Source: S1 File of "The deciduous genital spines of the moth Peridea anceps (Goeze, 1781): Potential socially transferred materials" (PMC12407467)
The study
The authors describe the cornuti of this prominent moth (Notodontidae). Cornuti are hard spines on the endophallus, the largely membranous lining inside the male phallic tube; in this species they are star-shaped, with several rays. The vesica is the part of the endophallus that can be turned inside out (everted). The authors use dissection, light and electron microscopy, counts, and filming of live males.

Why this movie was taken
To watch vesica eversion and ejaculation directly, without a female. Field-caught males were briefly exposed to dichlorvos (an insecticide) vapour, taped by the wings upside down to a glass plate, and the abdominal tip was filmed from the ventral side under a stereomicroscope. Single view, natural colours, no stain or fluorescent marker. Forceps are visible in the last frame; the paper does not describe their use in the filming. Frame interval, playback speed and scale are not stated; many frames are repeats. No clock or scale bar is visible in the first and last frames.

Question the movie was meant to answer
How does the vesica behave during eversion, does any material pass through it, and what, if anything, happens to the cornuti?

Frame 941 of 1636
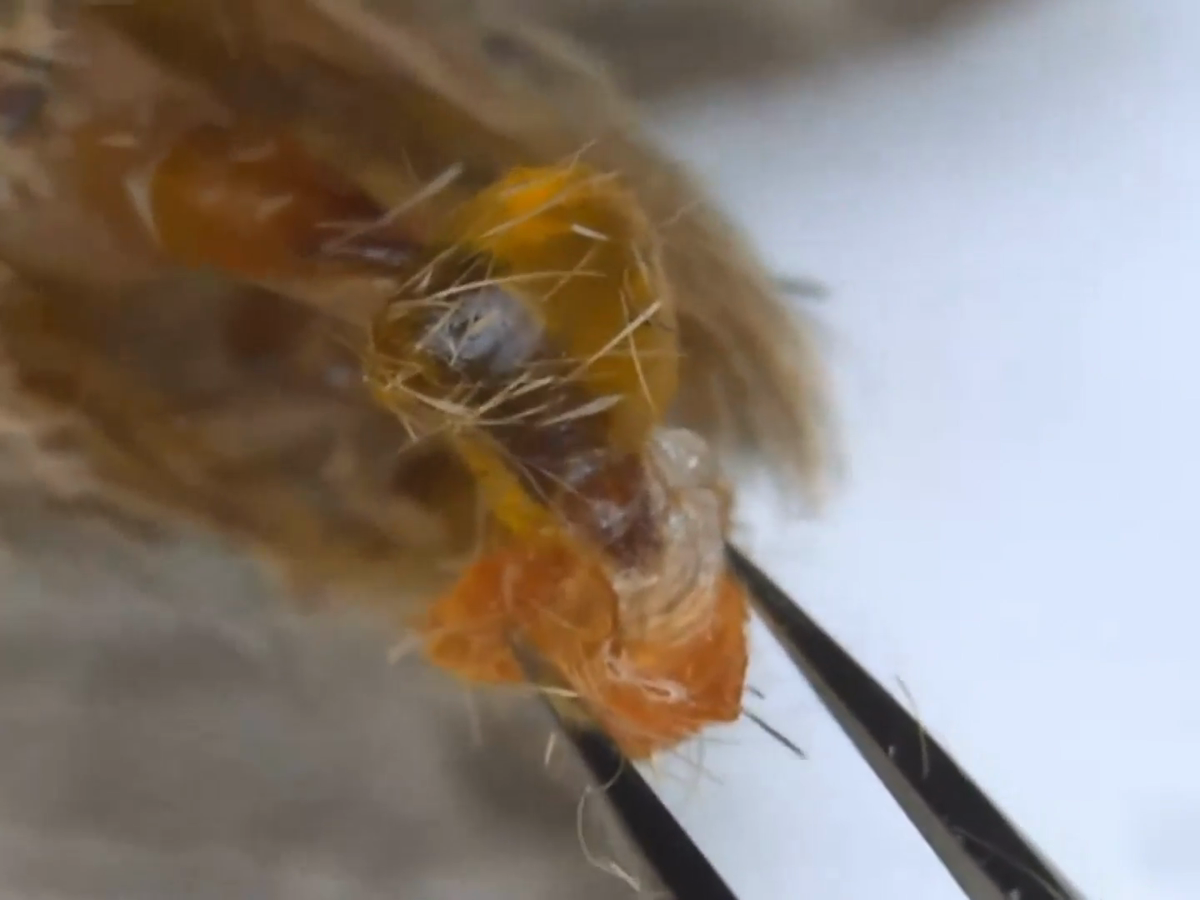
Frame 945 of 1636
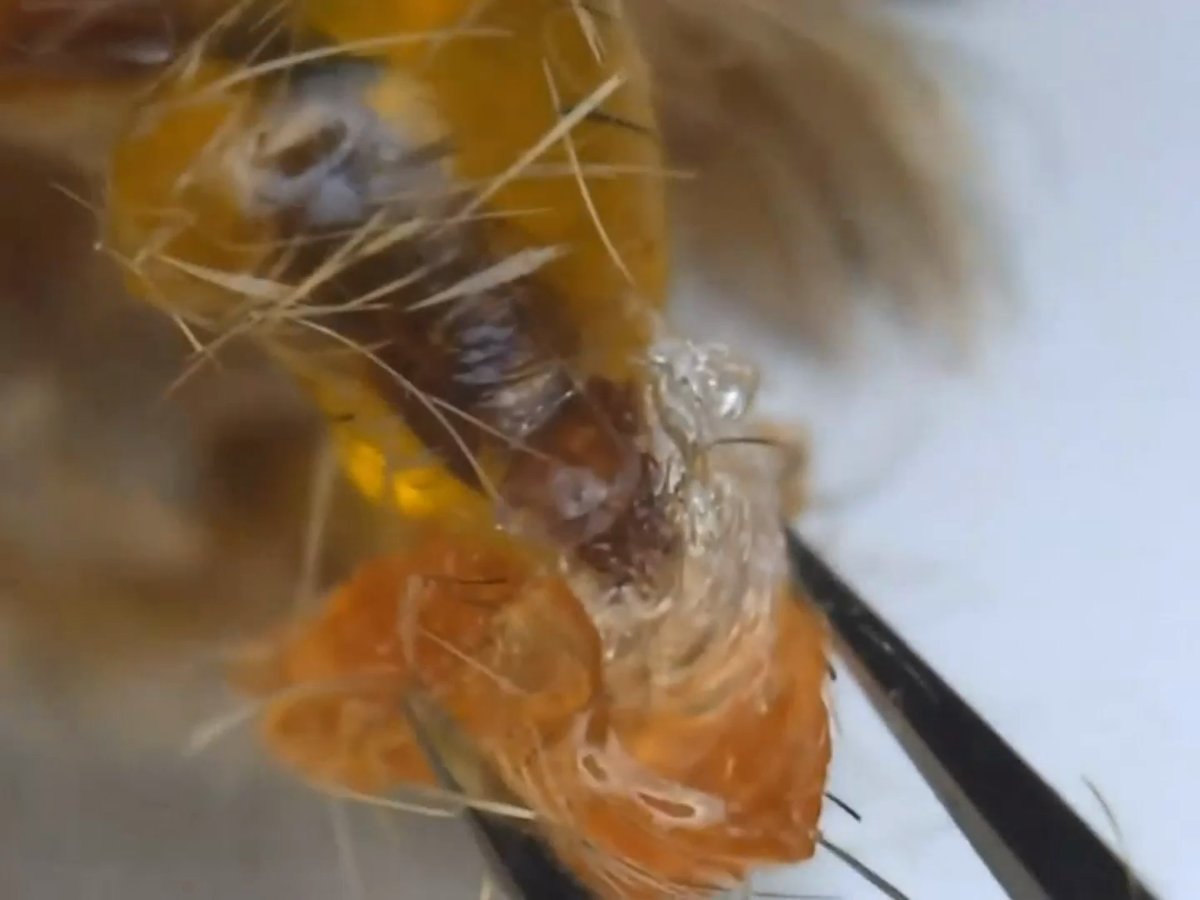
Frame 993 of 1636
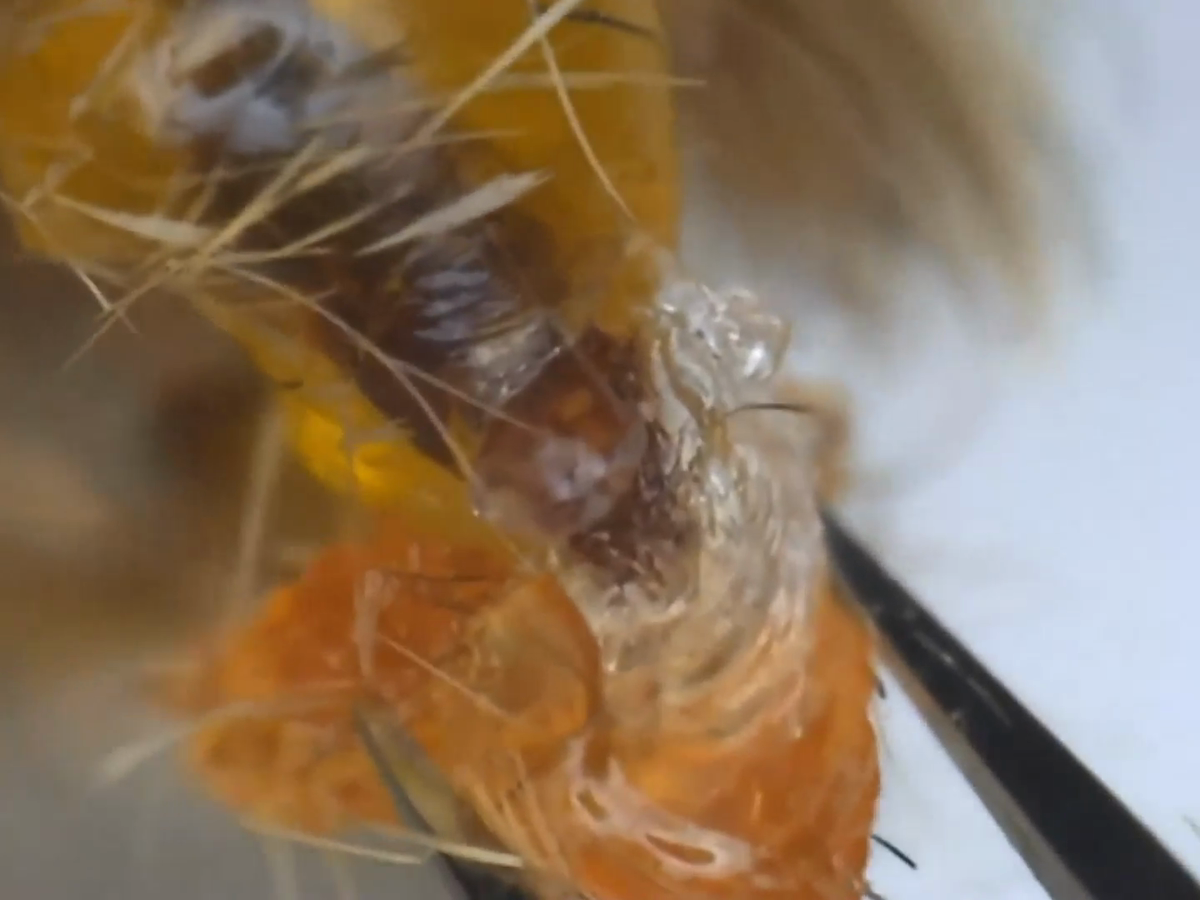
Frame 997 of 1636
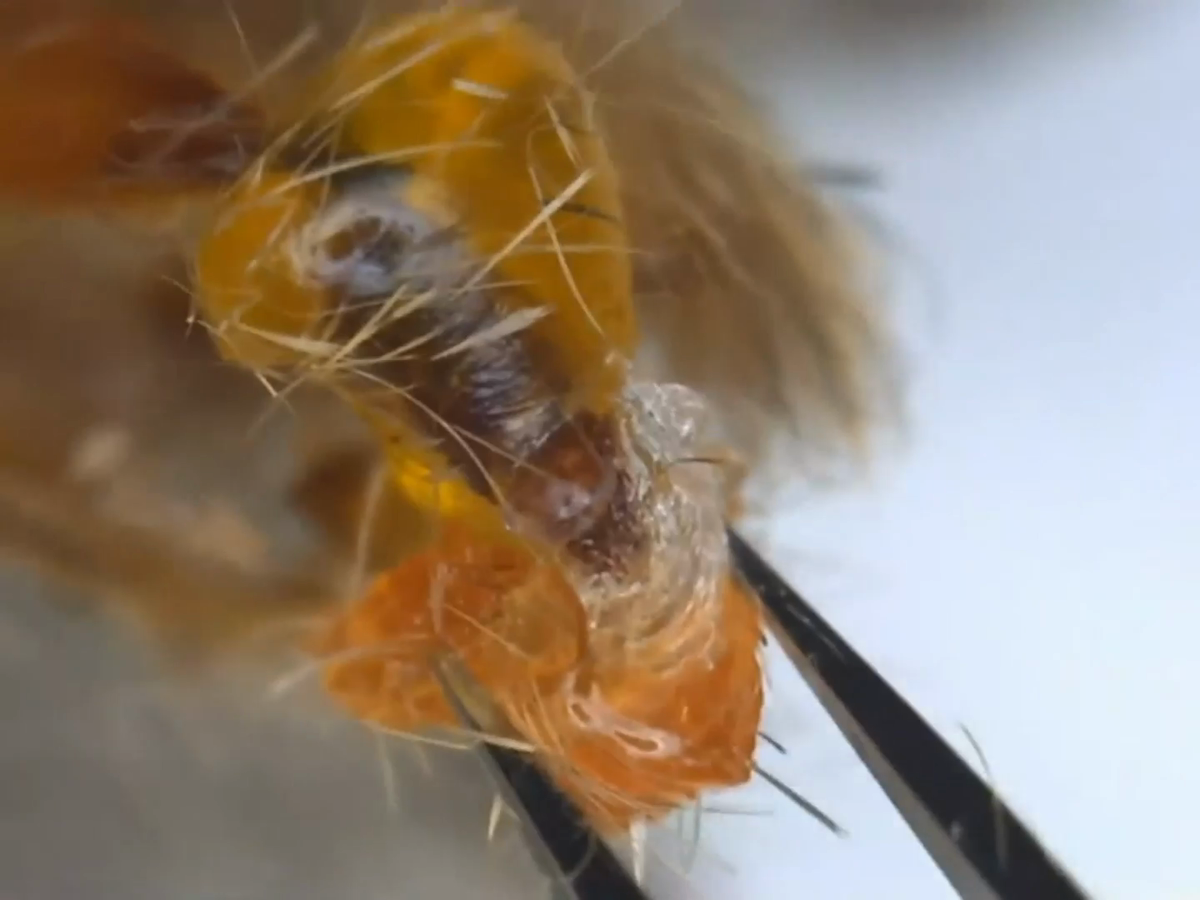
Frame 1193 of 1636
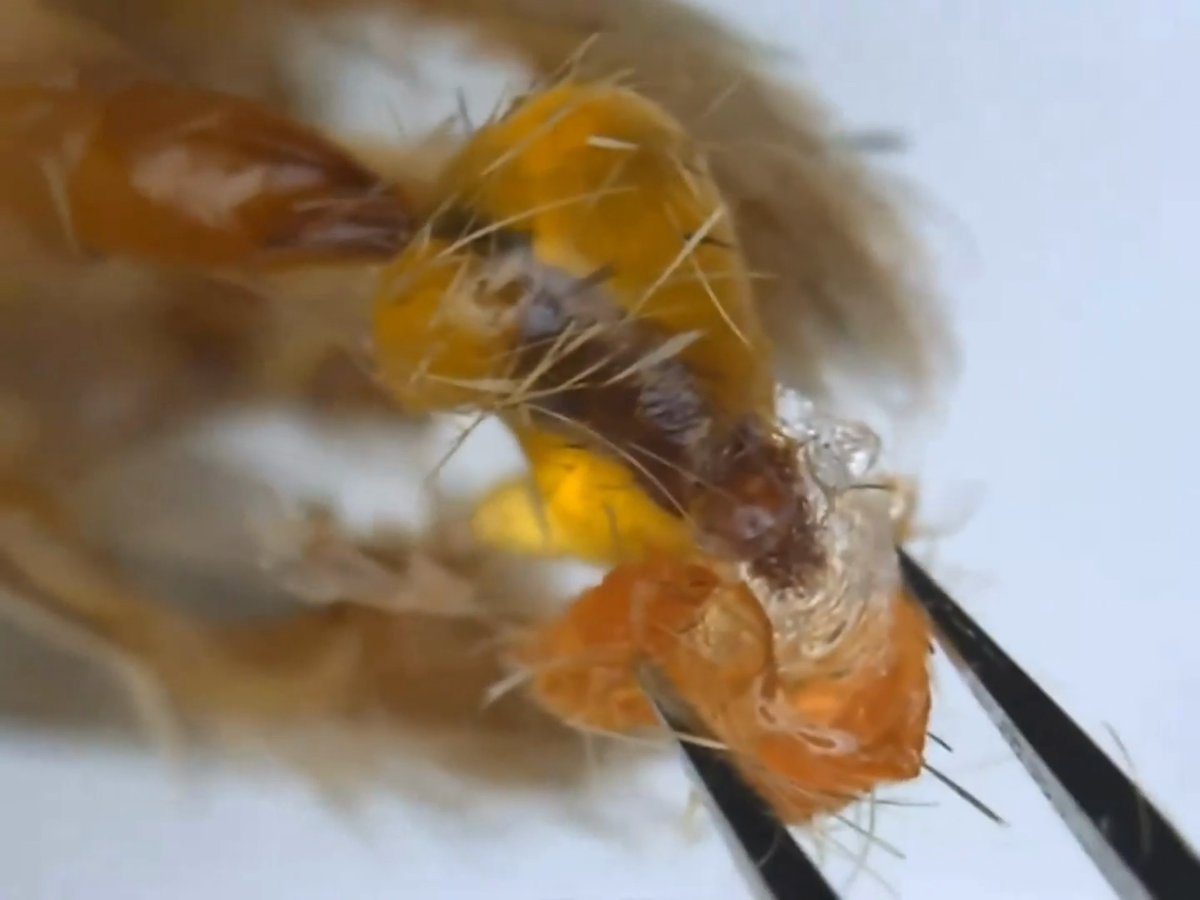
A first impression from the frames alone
Most of the visible cornutus mass was already seated against the spermatophore before the forceps pulled it away. The male's dark, rough-ended lump already lies against the spermatophore's pale folds at 945-1193. At 1237-1281 it leaves with the spermatophore almost intact, and the authors label it cornuti. Its fit against the folds suggests that a group of spines loosened together and was embedded while the secretion was still soft, so release may be part of discharge and not damage from pulling. The film does not show the moment of loosening, and traction could still have broken the last attachments.

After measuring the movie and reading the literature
Spine mass follows spermatophore, but forceps pulled first
In one filmed moth, a block of packed genital spines moves with the sperm package before the final break, but forceps already hold the package, so the film cannot show that the spines came loose on their own.

Males of this moth carry interlocked star-shaped spines that end up in the female. The question is whether, in this film, the spine mass had joined the spermatophore before forceps pulled, so that release belongs to discharge.

The timing cannot be upheld. Only frames about 94-115 are free of a tool, and they show a small dark piece meeting the spermatophore, not most of the mass. A tool is in view from about 121, forceps flank the spermatophore from 598, and the lump creeps outward in 742-940. The cited frames, 945-1193, are all under handling. Whether stalks were broken or intact cannot be tested here.

The contact is real. In 55 of 55 kept frames from 1087 to 1249 the lump stays 206-213 pixels from a spermatophore landmark, through the break, with stable scale. Before the break the lump moves away from the vesica's ridge, from 119 to about 150 pixels, or 130 to 150 counting only sharper frames from 1123. Two vesica landmarks keep their spacing in 49 of 50 frames. The spermatophore meanwhile moves away from the phallus. Against a pure slide, the vesica axis turns about seven degrees, so flexion may contribute, and vesica matches are weak at both ends. The single break falls between 1234 and 1237. One block leaves with about three stars on a thread; how many spines remain could not be counted.

My account is that secretion gripped the end of the pack and pulling drew the pack out. The shared motion is seen; the bond and the number of stalks already broken are inferred. Full prior loosening, or tearing by forceps alone, remain possible for this male. Normal transfer does not depend on forceps, because mated females contained 53-88 spines (n=6).

The source paper already has the biology: translucent material drags the spines, release is of the whole set, and most are held at the spermatophore collum. Its figures show broken stalks, the stalk transition and spines in females. I found no mention of forceps in the text or the supplement passages searched. What is left is a caution: the film cited for drag by secretion shows separation under forceps. It rests on one male. Sections of untouched males after discharge would settle it; micro-CT of fixed mating pairs has been done in a moth whose spines are not shed.

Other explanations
(a) Pack fully loosened by discharge and lifted out by forceps. For: gradual advance and one block. Against: abrupt break, no free movement without forceps, and little of the block seen before handling. About 0.2. 
(b) Pack attached throughout, all detachment here caused by pulling. For: forceps precede every measured advance; the stalk wall is continuous with the vesica and its break is mechanical. Against: the end piece meets the spermatophore before handling, though contact is not proof of a bond. About 0.15. As a general account it fails, since mated females contained 53-88 spines (n=6). 
(c) Splice, zoom or tracking artefact. Rejected for the coupling (55 of 55 frames, stable scale); flexion remains a partial alternative for the size of the advance. 
(d) Dark material left in the vesica is unreleased spines. Not excluded; the endophallite, which stays in the vesica and lies ventrally, is more likely.

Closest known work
PMC12407467 (opened), the source, is nearest: same group release, drag by late secretion and attachment to the collum. Left as new: only the relative-motion measurement in one male and the caution that the filmed separation was under forceps. 
PMC10334621 (opened at cornuti passages): Tortrix viridana, micro-CT of pairs fixed in copulation plus a DDVP-treated male; its cornuti are non-deciduous. 
PMC3391919 and PMC4493341 (abstracts only): spider genital pieces or setae as plugs; general analogue. Cordero and Miller, cited by the source as the earlier transfer model, was not read. Searches 19-21 and 27-30 gave no other paper on caltrop spine release.

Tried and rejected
Colour mask for the fraction of spines released: cannot separate spines from sclerite or body. Creep in 97-562: camera and tilt dominate (lump-spermatophore 122-140 px). Vesica recoil at the break: chained drop 1.07 to 0.99 not supported by direct matching (171 px at 1234 and 1240), dropped. Smaller patches mismatched the vesica or spermatophore lobe in some frames. In the 50-frame test the phallus landmark fails by 1249 and vesica matches are weak at both ends, so the advance is also given from 1123 only.

